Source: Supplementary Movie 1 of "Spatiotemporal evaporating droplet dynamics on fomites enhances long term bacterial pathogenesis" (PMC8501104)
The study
The authors let small droplets carrying the gut bacterium Salmonella Typhimurium dry on surfaces, as a model of contaminated objects (fomites). They compare live wild-type, live fliC-deficient (flagellar mutant) and fixed dead bacteria in saline, pure water, dextrose and mucin, using imaging, flow measurement and modelling, and then test the bacteria's survival and infectivity.

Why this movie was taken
It records live fliC-deficient Salmonella inside an evaporating droplet of 0.9 wt% saline. The bacteria carry red fluorescent protein, shown here in grey, so bright objects are fluorescence from bacteria. It is a single panel at high magnification, with the edge of the droplet in view. In the study, droplets were about 0.5 µl, about 0.9 mm in radius, and dried in roughly 3 to 7 min at 25–28 °C and 44–48% humidity. Scale bar 20 µm. No clock is printed; the frame interval, the stage of drying and the exact microscope used for this movie are not stated.

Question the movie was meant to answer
How do the bacteria move and where do they settle near the droplet edge as the liquid evaporates?

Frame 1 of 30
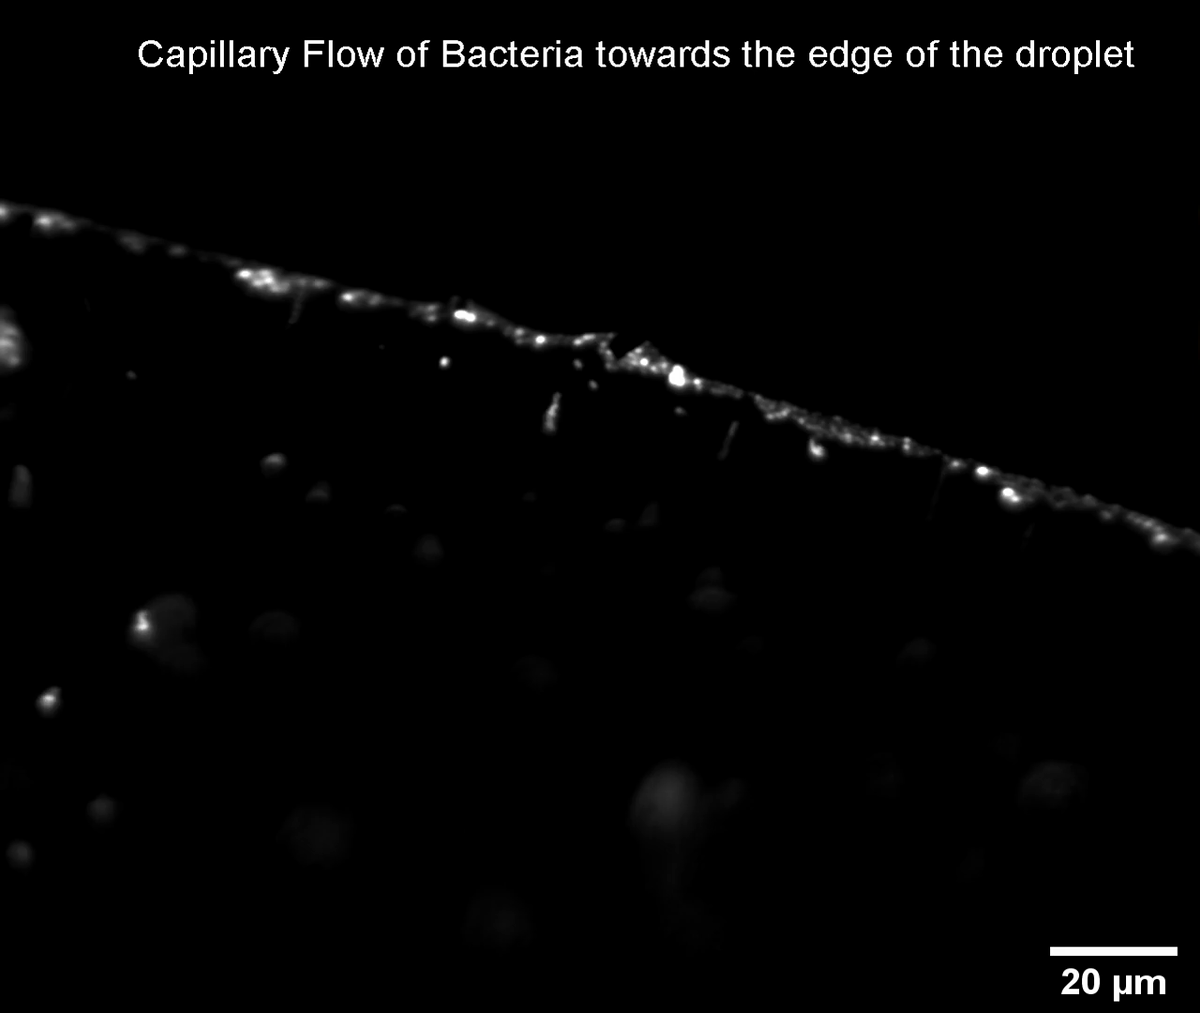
Live Salmonella lacking FliC, the main subunit of one of its two flagellin types, are being carried by a drying saline droplet and are already collecting at its rim. In a droplet whose edge stays pinned, water generally evaporates fastest at the thin rim, and liquid flows outward to replace it, bringing suspended cells along. In other Typhimurium strains, deleting fliC more than halves swimming spread but leaves some, partly through the other flagellin, FljB [PMC11654181], so the mutant helps test how far flow alone can position living bacteria. Evaporation also concentrates the salt, so cells at the rim probably face rising osmotic stress. RFP shows where cells are, not whether they remain viable.

Here, bacteria form a narrow, uneven band along the contact line, only about one to a few cell widths deep, with brighter clumps and sparser stretches, so deposition began before this frame. Just inside it, several faint streaks run roughly perpendicular to the edge. Some are about 5–7 µm long, longer than a typical 2 µm Salmonella rod, so they are probably single cells smeared by fast travel during the exposure; one frame cannot give their direction. Farther inward, cells are scattered and blurred, consistent with suspension above the focal plane where the droplet thickens. That suggests the interior is still liquid; salt crystals would not fluoresce, so their absence cannot be read from this signal.

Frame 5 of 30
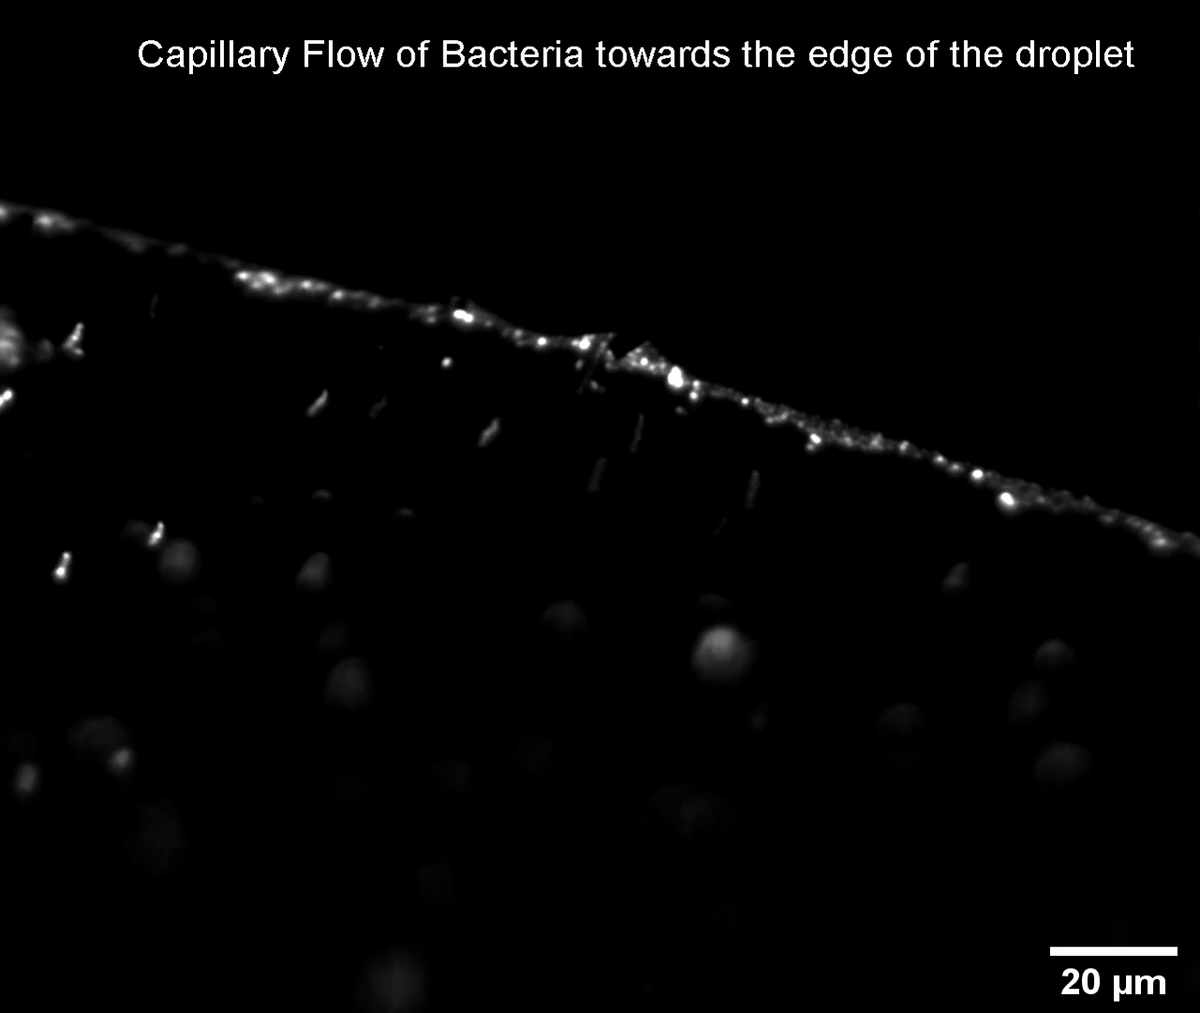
Outward flow is now delivering the FliC-deficient bacteria to the rim, which resolves the direction left open earlier. Neighbouring cells travel on nearly parallel paths toward the contact line, covering about 11–25 µm over these four frame steps without visible reversals or tumbles. That shared direction fits passive transport better than independent swimming, though residual FljB-driven motility cannot be excluded.

Several cells speed up on approach and turn from broad blurs into narrow streaks, as expected if the thinning liquid wedge brings them into focus and squeezes the flow. Others lag or slow, probably because liquid near the substrate moves more slowly or because the cells drag on it. A few cells stay fixed inside the rim, probably adhered, so not every interior cell is freely suspended.

The band is not perfectly anchored: its outer margin creeps inward by about 0.2–0.6 µm, most on the right flank, while a fixed cell just inside it stays put. The contact line may be giving way slightly, or the thinning wedge may be pushing cells inward while the line stays pinned; RFP does not show the liquid's edge itself. Bacteria now partly bridge a sparse stretch, and older clumps keep their order along the band, so arrivals appear to be retained.

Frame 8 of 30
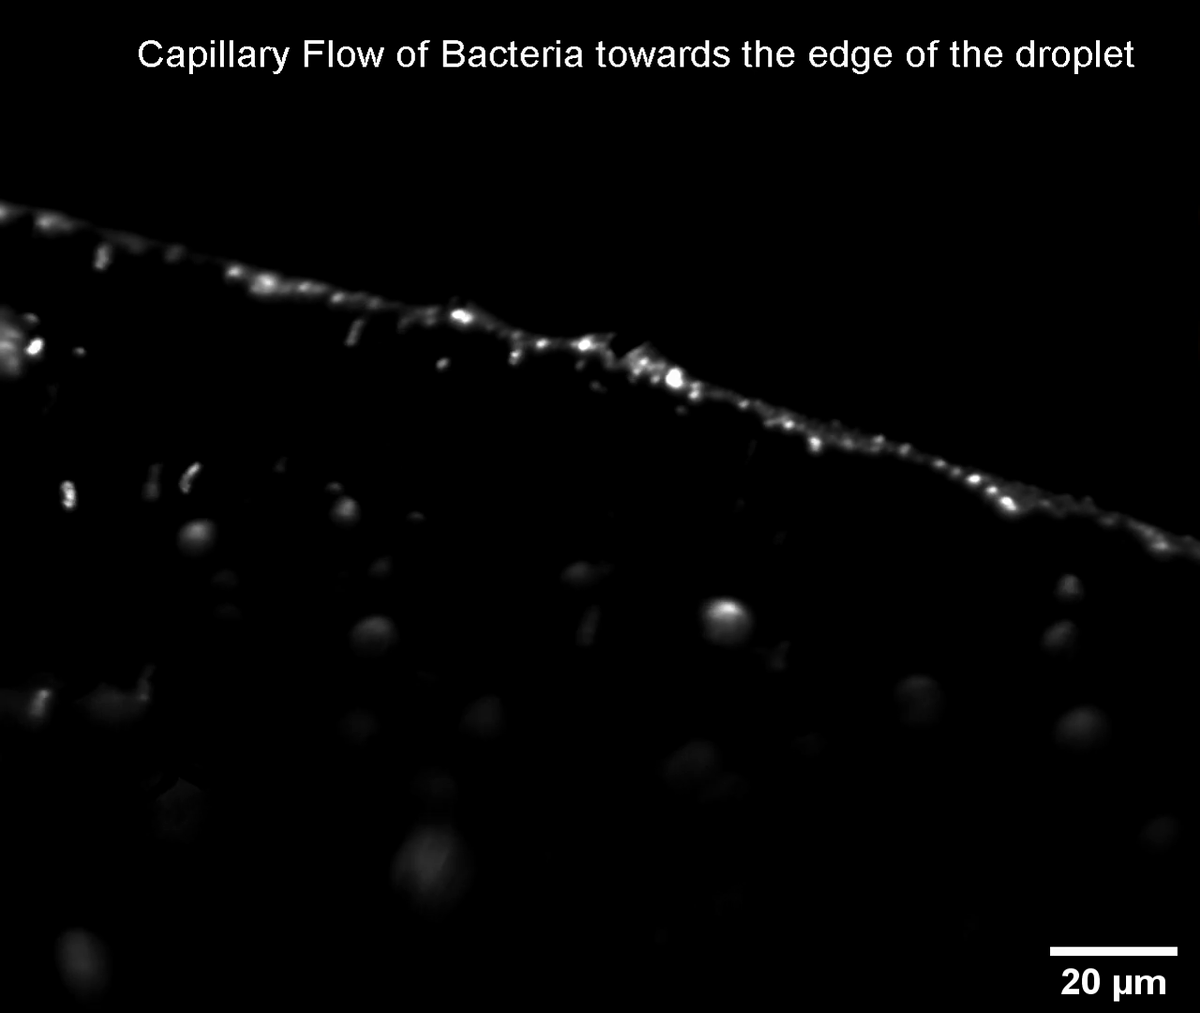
Evaporation-driven flow keeps feeding the rim, and individual captures can now be followed. Several bacteria that were approaching at frame 5 have reached the band. One has joined the bright clump on the right flank, extending it into a short row, while another sits at the inner face of the band near mid-edge. The arrivals stop there, which strengthens the case for retention. Pinning is imperfect, because the band's outer margin slips inward by a further 0.2–0.6 µm, again most on the right flank.

Suspended cells still advance without visible reversals, but travel anywhere from about 5 to 19 µm over these three frame steps. One strongly defocused cell deep in the interior is among the fastest, which fits faster flow above the substrate, although not every blurred cell is fast.

Some in-focus rods also change orientation as they travel, and a V-shaped object, possibly two joined cells, straightens on its way to the rim. Shear can rotate passive rods this way, so turning alone is not evidence of swimming. A few cells just inside the rim stay put or barely creep, probably adhered or dragging on the surface.

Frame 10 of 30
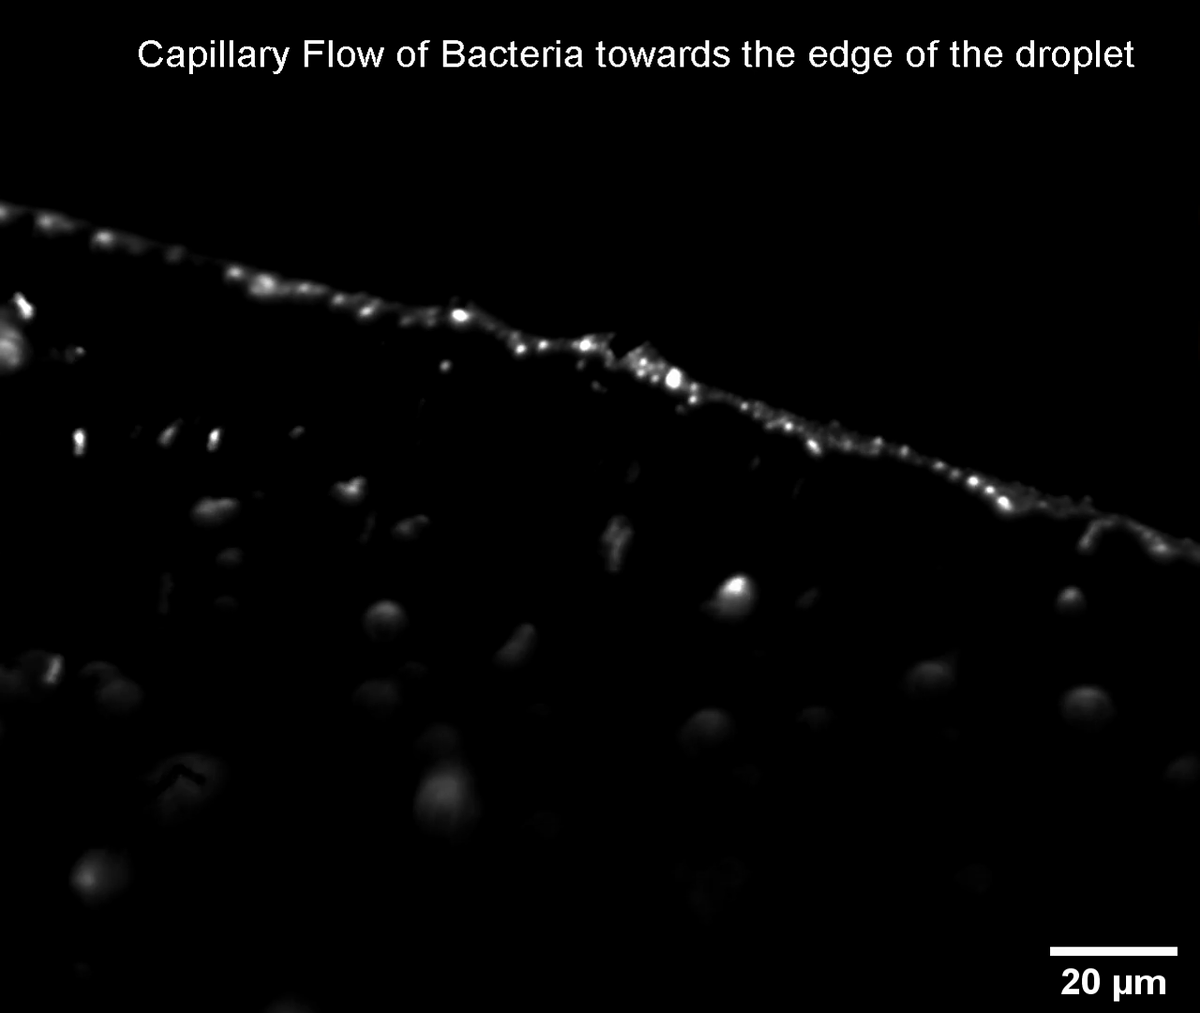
Evaporation-driven flow completes the delivery of several bacteria, and the last few micrometres are quick. Two rods that were 3–4 µm short of the band on the left flank reach it within one frame step, then hold position through the next, so they are captured and not merely slowing. One now lies within the line of the rim, presumably aligned by the narrowing wedge. On the right flank another cell has come up against the band, leaving a hooked outline that could be a bent chain or a rod smeared as it swings along the edge.

Transport remains layered. Near mid-field a narrow rod catches up with a blurred cell until they overlap, probably at different heights. Deep interior cells advance 11–14 µm, focused rods nearer the rim 7–9 µm, but many blurred cells between them only 3–5 µm. This weakens the earlier suggestion that blurred, elevated cells ride faster flow. On the far left, one rod moves past a stationary clump without being retained, so contact with stuck material does not guarantee capture.

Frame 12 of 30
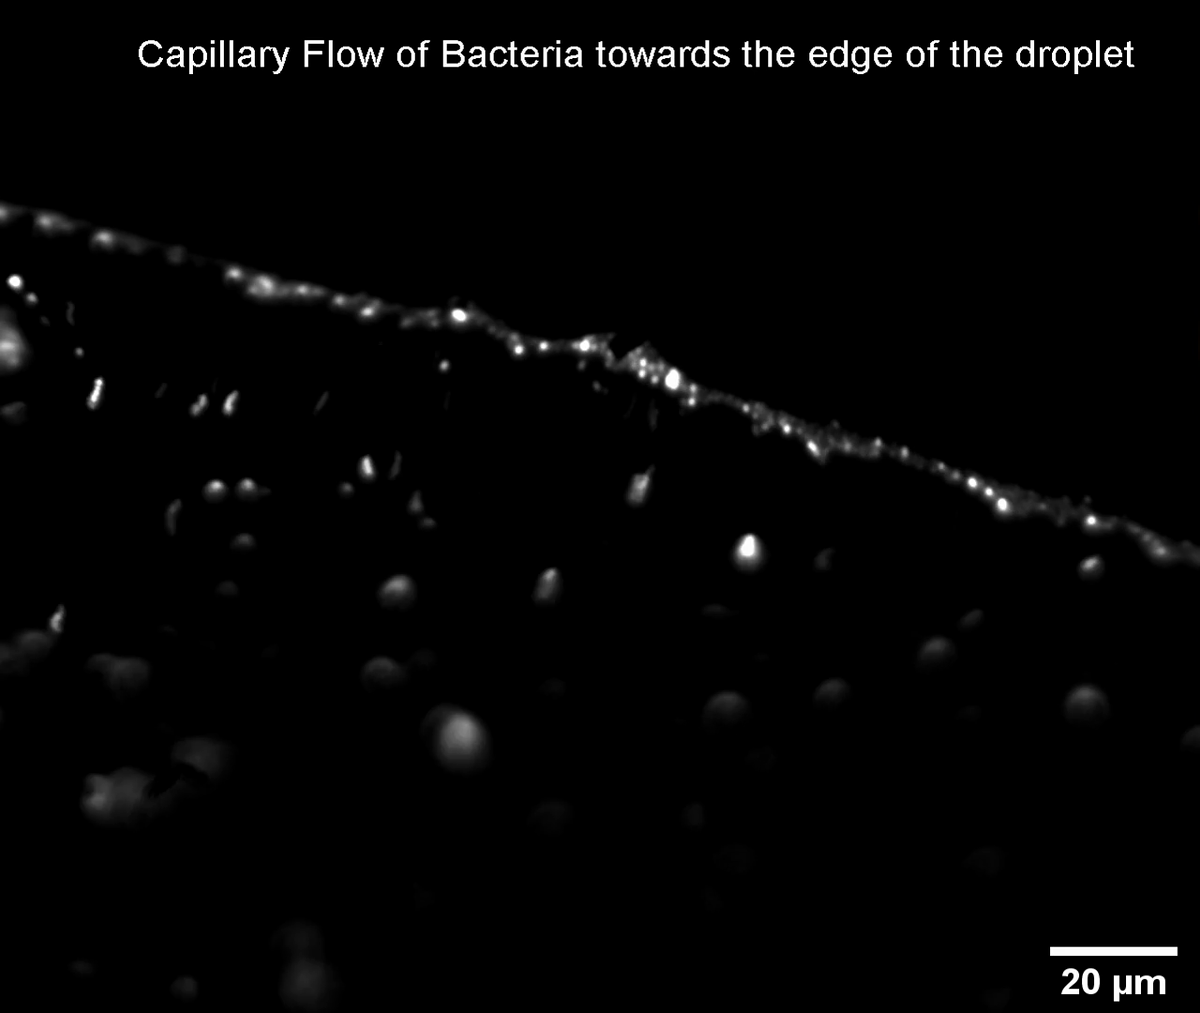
Capillary flow continues to load the rim, and the hooked object on the right flank now reads as one of its captures. By frame 11 it has become a compact bright spot in the band, and it stays there at frame 12, so a rod smeared while swinging into place fits better than a bent chain. A fainter cell right of mid-edge also closes on the band and merges with its inner face.

Travel still depends on position: a blurred cell deep on the left covers about 13 µm, rods nearer the rim 6–9 µm, and many mid-depth cells 3–5 µm. One strongly defocused cell inside the right flank does not move while a neighbour advances about 6 µm. It may be stuck to the substrate outside the focal plane or held in a slow layer, so blur alone cannot tell us height. On the left, a broad blur sharpens into two spots about 5 µm apart that advance together, probably neighbouring or linked cells entering focus.

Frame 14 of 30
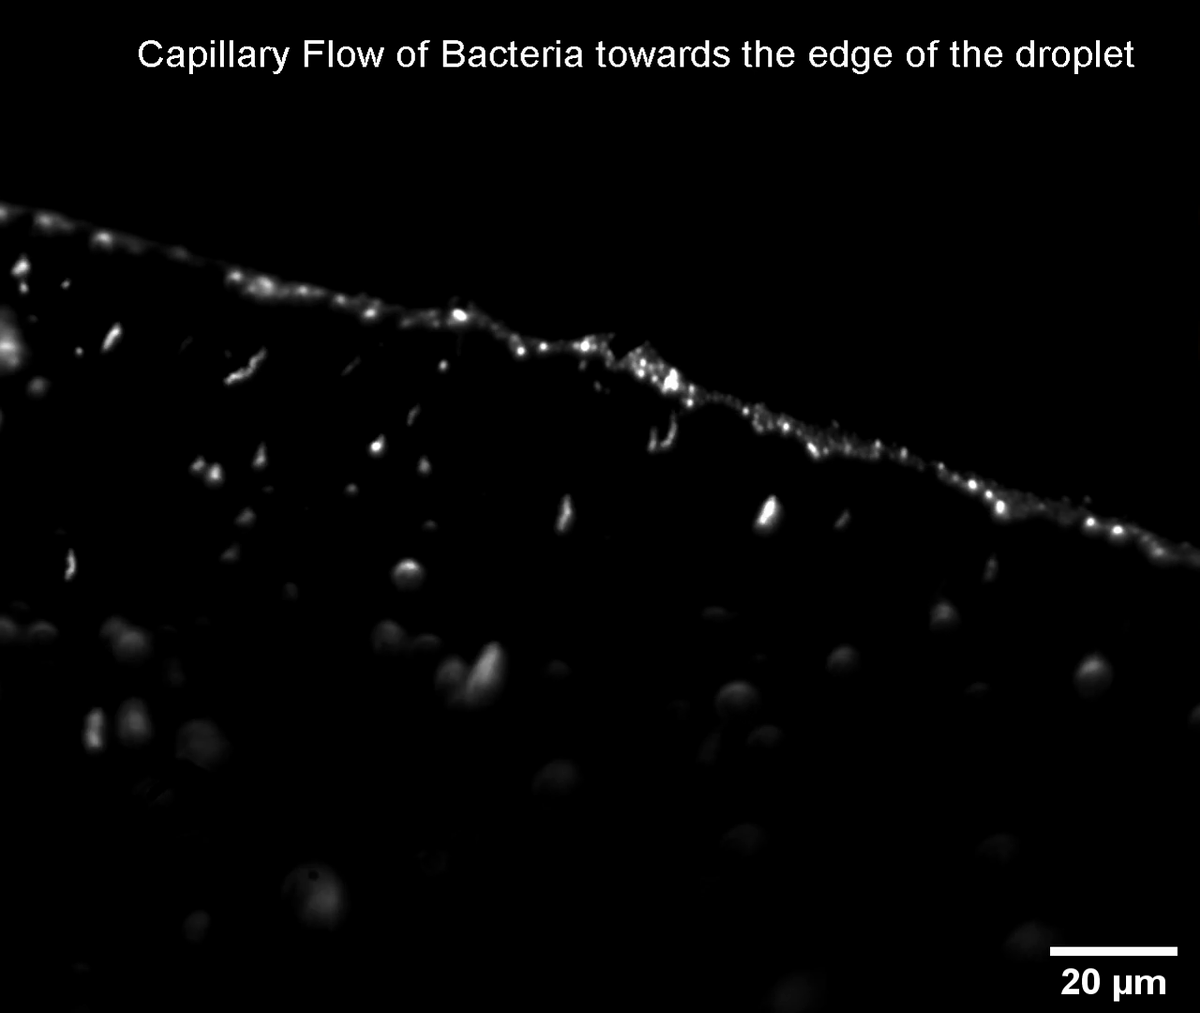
Capillary flow adds another cell to the rim on the right flank, and its approach is visible throughout: a compact spot about 7 µm inside the band becomes a faint streak beside it at frame 13, then a bright spot within it at frame 14. The band itself keeps creeping inward, and its outer margin now lies a little under 1 µm inside its first position on the left flank but over 2 µm inside on the right. Whole clumps shift together, so either the contact line is yielding unevenly or the thinning wedge is pushing deposited cells inward.

Flow also rearranges cells on the way. On the left, two rods about 5 µm apart draw together into a crooked end-to-end object, whereas a single-looking rod inside the mid-rim opens into a V of two segments. The first suggests drawing together by uneven flow, though true adhesion is unproven; the second could be two overlapping cells or a joined pair bending in shear. The left-hand pair I called "neighbouring or linked" now separates, one moving about 5 µm and the other 2–3 µm, so neighbouring, unlinked cells is the better reading. Deeper, a bright blur pulls clear of a slower cell, again consistent with speeds varying by height.

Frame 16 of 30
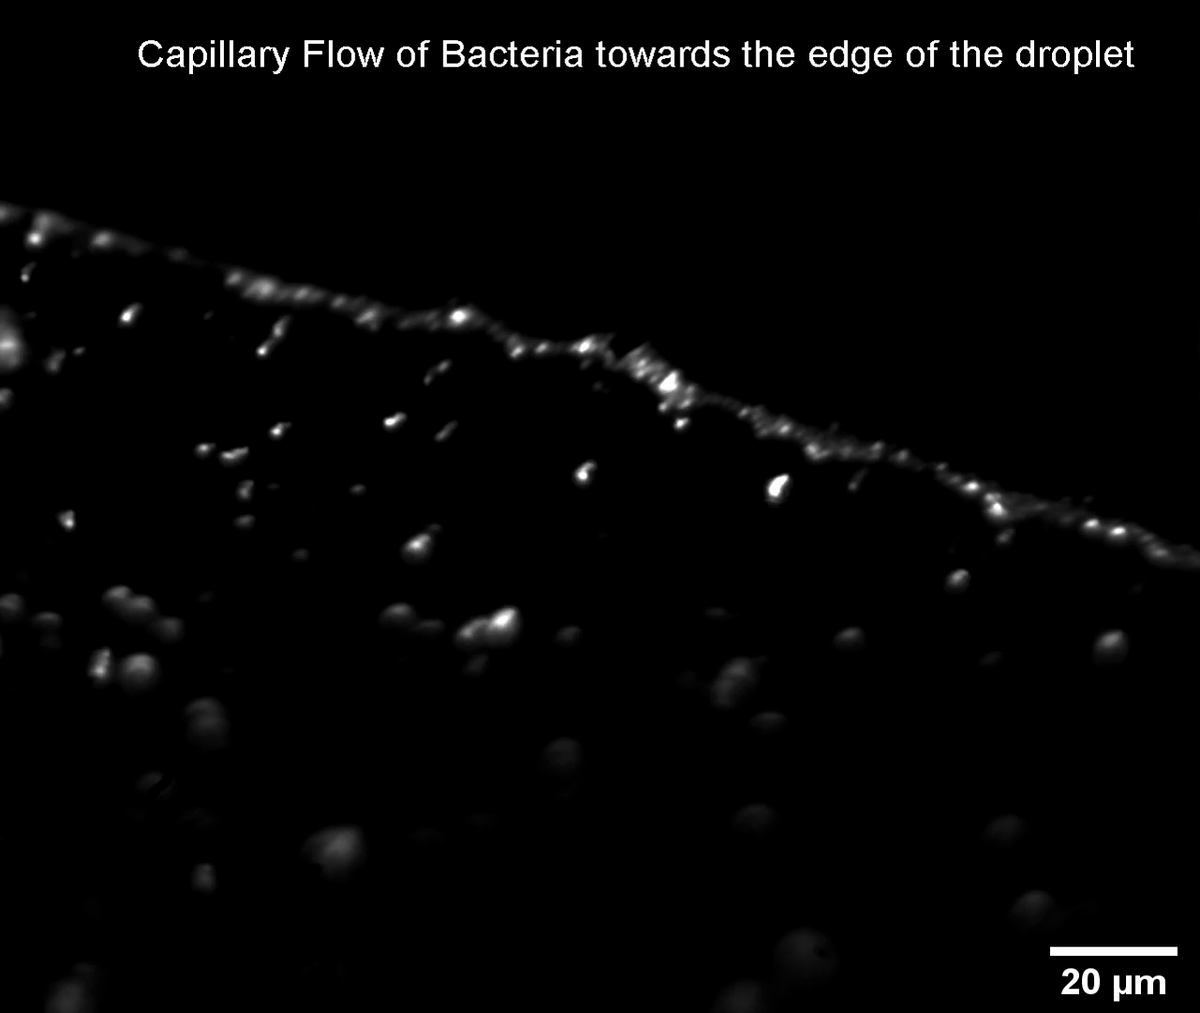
Capillary flow keeps loading the rim, and it also sorts cells that looked joined. The V inside mid-rim comes apart: by frame 15 it is a faint rod and a bright spot. By frame 16 the rod appears to have merged with the inner face of the band, while the spot has held still for a frame a few micrometres short. Two separate bacteria are now the better reading, with the spot perhaps snagged on the substrate. The crooked pair on the left instead straightens and travels about 7 µm together, which favours a real link, though shared flow could also hold them in step.

A cell on the far left settles against the band, and a faint streak left of mid-edge merges with it. Nearby, a rod advances about 8 µm onto a stationary cell; whether it stays is not yet known. In frame 16 the band blurs as interior cells sharpen, so a focus shift is likely, and that sharpening does not show cells sinking.

